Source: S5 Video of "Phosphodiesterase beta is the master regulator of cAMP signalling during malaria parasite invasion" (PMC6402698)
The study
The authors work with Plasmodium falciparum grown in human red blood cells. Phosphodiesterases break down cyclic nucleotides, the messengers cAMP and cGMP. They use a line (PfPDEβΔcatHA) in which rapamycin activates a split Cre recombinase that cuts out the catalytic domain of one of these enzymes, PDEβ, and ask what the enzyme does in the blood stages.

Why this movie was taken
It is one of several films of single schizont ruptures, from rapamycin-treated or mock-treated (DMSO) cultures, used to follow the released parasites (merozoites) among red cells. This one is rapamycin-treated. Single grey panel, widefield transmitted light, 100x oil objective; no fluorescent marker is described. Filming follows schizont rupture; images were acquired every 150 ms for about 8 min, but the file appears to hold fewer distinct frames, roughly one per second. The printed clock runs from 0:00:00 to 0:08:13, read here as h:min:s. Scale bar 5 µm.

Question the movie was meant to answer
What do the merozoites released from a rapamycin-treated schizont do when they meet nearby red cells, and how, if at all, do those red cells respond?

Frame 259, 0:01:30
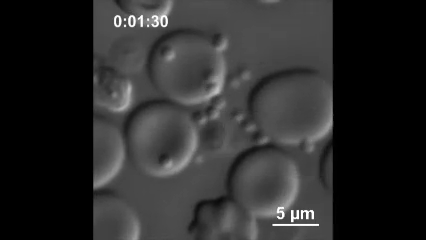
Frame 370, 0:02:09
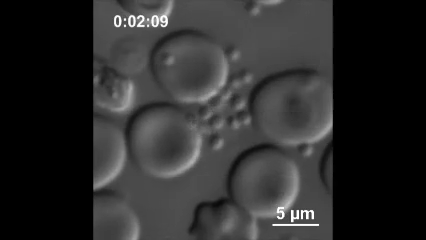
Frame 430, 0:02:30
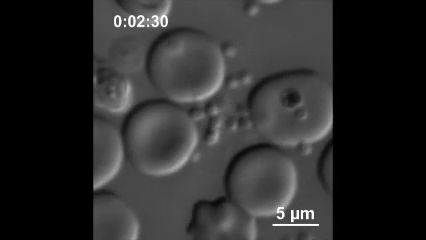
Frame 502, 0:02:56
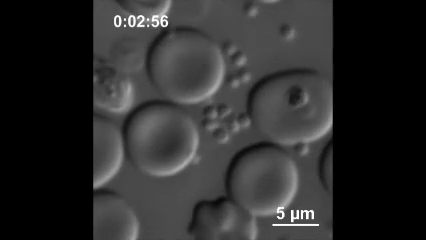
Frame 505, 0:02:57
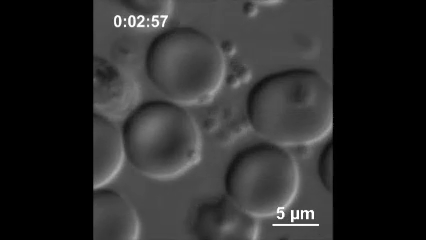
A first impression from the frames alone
One nearly fixed small body may account for two separate pulling episodes on the same stretch of membrane, about 90 s apart. Seen: the margin is drawn to a point around a body at about 0:56-1:10. The rim then rounds up, but a faint small body stays just outside it at almost the same place in the sampled frames at 1:24, 1:30, 1:38, 1:52, 2:06, 2:21 and 2:30. The margin is drawn to that spot again at about 2:34-2:59. The body is still outside the rim at 3:04 and gone by 3:17. The notes treated these as separate contacts. Established: an elastic membrane springs back when released, and drawing a rim outward needs something to pull against. Inference: one parasite, perhaps anchored to the glass, may have stayed connected to the host by a thin invisible tether or repeatedly re-bound the same patch. This would be a slow engage-release-engage cycle rather than a series of chance visits. A merozoite glued to glass and bumped by the cell is the plain alternative.

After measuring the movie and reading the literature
Tugged cell edge may be an overlapping parasite
In one film, a malaria parasite loitering at the edge of one red cell seems to pull the edge to a point twice, but laying the image of a free parasite over the undeformed cell fitted all 17 pulled-looking frames tested better than stretched membrane alone, so a pull-release-pull tether is not needed, though weak pulling is not ruled out.

The missing test comes first: I did not fit overlap and membrane stretching together, so the amount of true pulling is unknown. Everything measured is one site on one cell in one film.

A parasite is there. From about 83 to 153 s a small bright spot sits just outside the lower-right rim, steady in the lab frame to about 0.07 µm at 90-112 s. At 193-194 s it vanishes within one 1 s step and a complete merozoite appears 1.4 µm away and drifts off; none was seen approaching. The spot was very probably that merozoite. Whether it was also the one at the rim during the first episode is open: a dark blob hides the site at 80-83 s while a merozoite turns up on the cell face.

The pulling is the weak part. In this contrast a merozoite is a dark-bright pair, and the lower-right rim is bright too. The freed merozoite's image laid over the undeformed cell gives a corner and dark pit. It halves the residual error in both episodes (21.1 to 9.7; 11.4 to 5.6) and beats a tent alone in 17 of 17 frames; empty frames return an amplitude near zero. But the tent contained no merozoite, so this proves overlap, not absence of stretch. Against my reading, the first-episode amplitude exceeds one, the edge there peaks 3.2 px outward, and overlay won only 4 of 6 late frames and 2 of 10 gap frames.

In the gap phase the membrane is not at rest: it sits about 0.27 µm inside the line it takes after the merozoite leaves, which overlay cannot explain. The cell also rocks. The opposite rim tracks the rim at the body (rho 0.63), and the second episode begins as the cell swings about half a micrometre towards the parasite. The simplest account, inferred, is a loitering merozoite that a rocking cell rides over and backs away from.

A similar recurring corner occurs at one other site in this film. Four other films gave no clear case by eye.

The paper labels the film as showing deformation and counts deforming merozoites. Weiss 2015 already reports deformation in multiple waves and long unproductive contact. The body's persistence is confirmed; the tether cycle is not supported. Rim overlap could mislead scoring by eye, but nothing here shows that it affected the paper's counts.

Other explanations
1. Repeated active deformation by one attached merozoite, true tenting under the optical overlap. For: episode 1 amplitude above 1, edge peak +3.2 px, corner at about 119 s, published 'multiple waves' of deformation. Against: tent alone fits worse in 17/17 frames, site average excess about 1 px. About 25%; it can coexist with overlap.

2. Merozoite held on glass and bumped by the cell. For: lab-fixed position at 90-112 s while the cell lies 1-4 px displaced. Against: lobe shifts 2-5 px in episode 2, then it floats off. No position-jitter control from other stuck merozoites (a check failed). A temporary hold is part of the best explanation.

3. Different merozoites in episode 1 and afterwards. For: site hidden at 80-83 s, merozoite appears on the cell face, contrast drops. Against: a bright spot stays near the same place. About 35%, independent of the other items.

4. Invisible tether. None is seen; the rim is dented inward in the rounded phase. For: lobe moves outward about 2 px as the rim retracts, within possible merging bias. About 5%. No membrane dye, so not testable here.

5. Permanent debris on glass. Excluded: spot empty after 194 s.

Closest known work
Nearest: PMC4344246 (Weiss 2015, opened by passages). Deformation lasts from a fraction of a second to several seconds and 'can occur in multiple waves'; heparin-treated merozoites keep contact for extended periods with little deformation; cytD-treated ones tend to detach and contact other cells. Same: repeated deformation, long unproductive contact. Differs: no body at one rim site over minutes in the passages read. Left as new: only the single-film detail that rim overlap can mimic tenting.

PMC11449297 (optical tweezers, opened by passages): an attached red cell stretches when pulled, then detaches; mean 24 and 36 pN in two strains. Differs: external pulling.

PMC7269671 (opened, one passage): stochastic-bond simulation with dynamic deformations. Could give on-off engagement without a tether (my inference).

PMC13212327 (review, opened by passages): gliding linked to pre-invasion deformation; motility depends on substrate.

PMC10269477 (opened by passages): GAP40 knockdown merozoites attach without invading.

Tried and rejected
Permanent debris: rejected. Stage drift: rejected. Small vesicle: unlikely, given lobe amplitude and departure as a merozoite. Merozoite's dark half masking the rim in the gap phase: rejected, overlay predicts the rim at 40-43 px where 32-36.5 is observed. Body-cell position correlation was weak (rho 0.22 in x, 0.06 in y). Position-jitter controls failed: two NaN, one too noisy. Not run: combined overlay-plus-tent fit, overlay test at the upper-cell site, full-rate tracking.

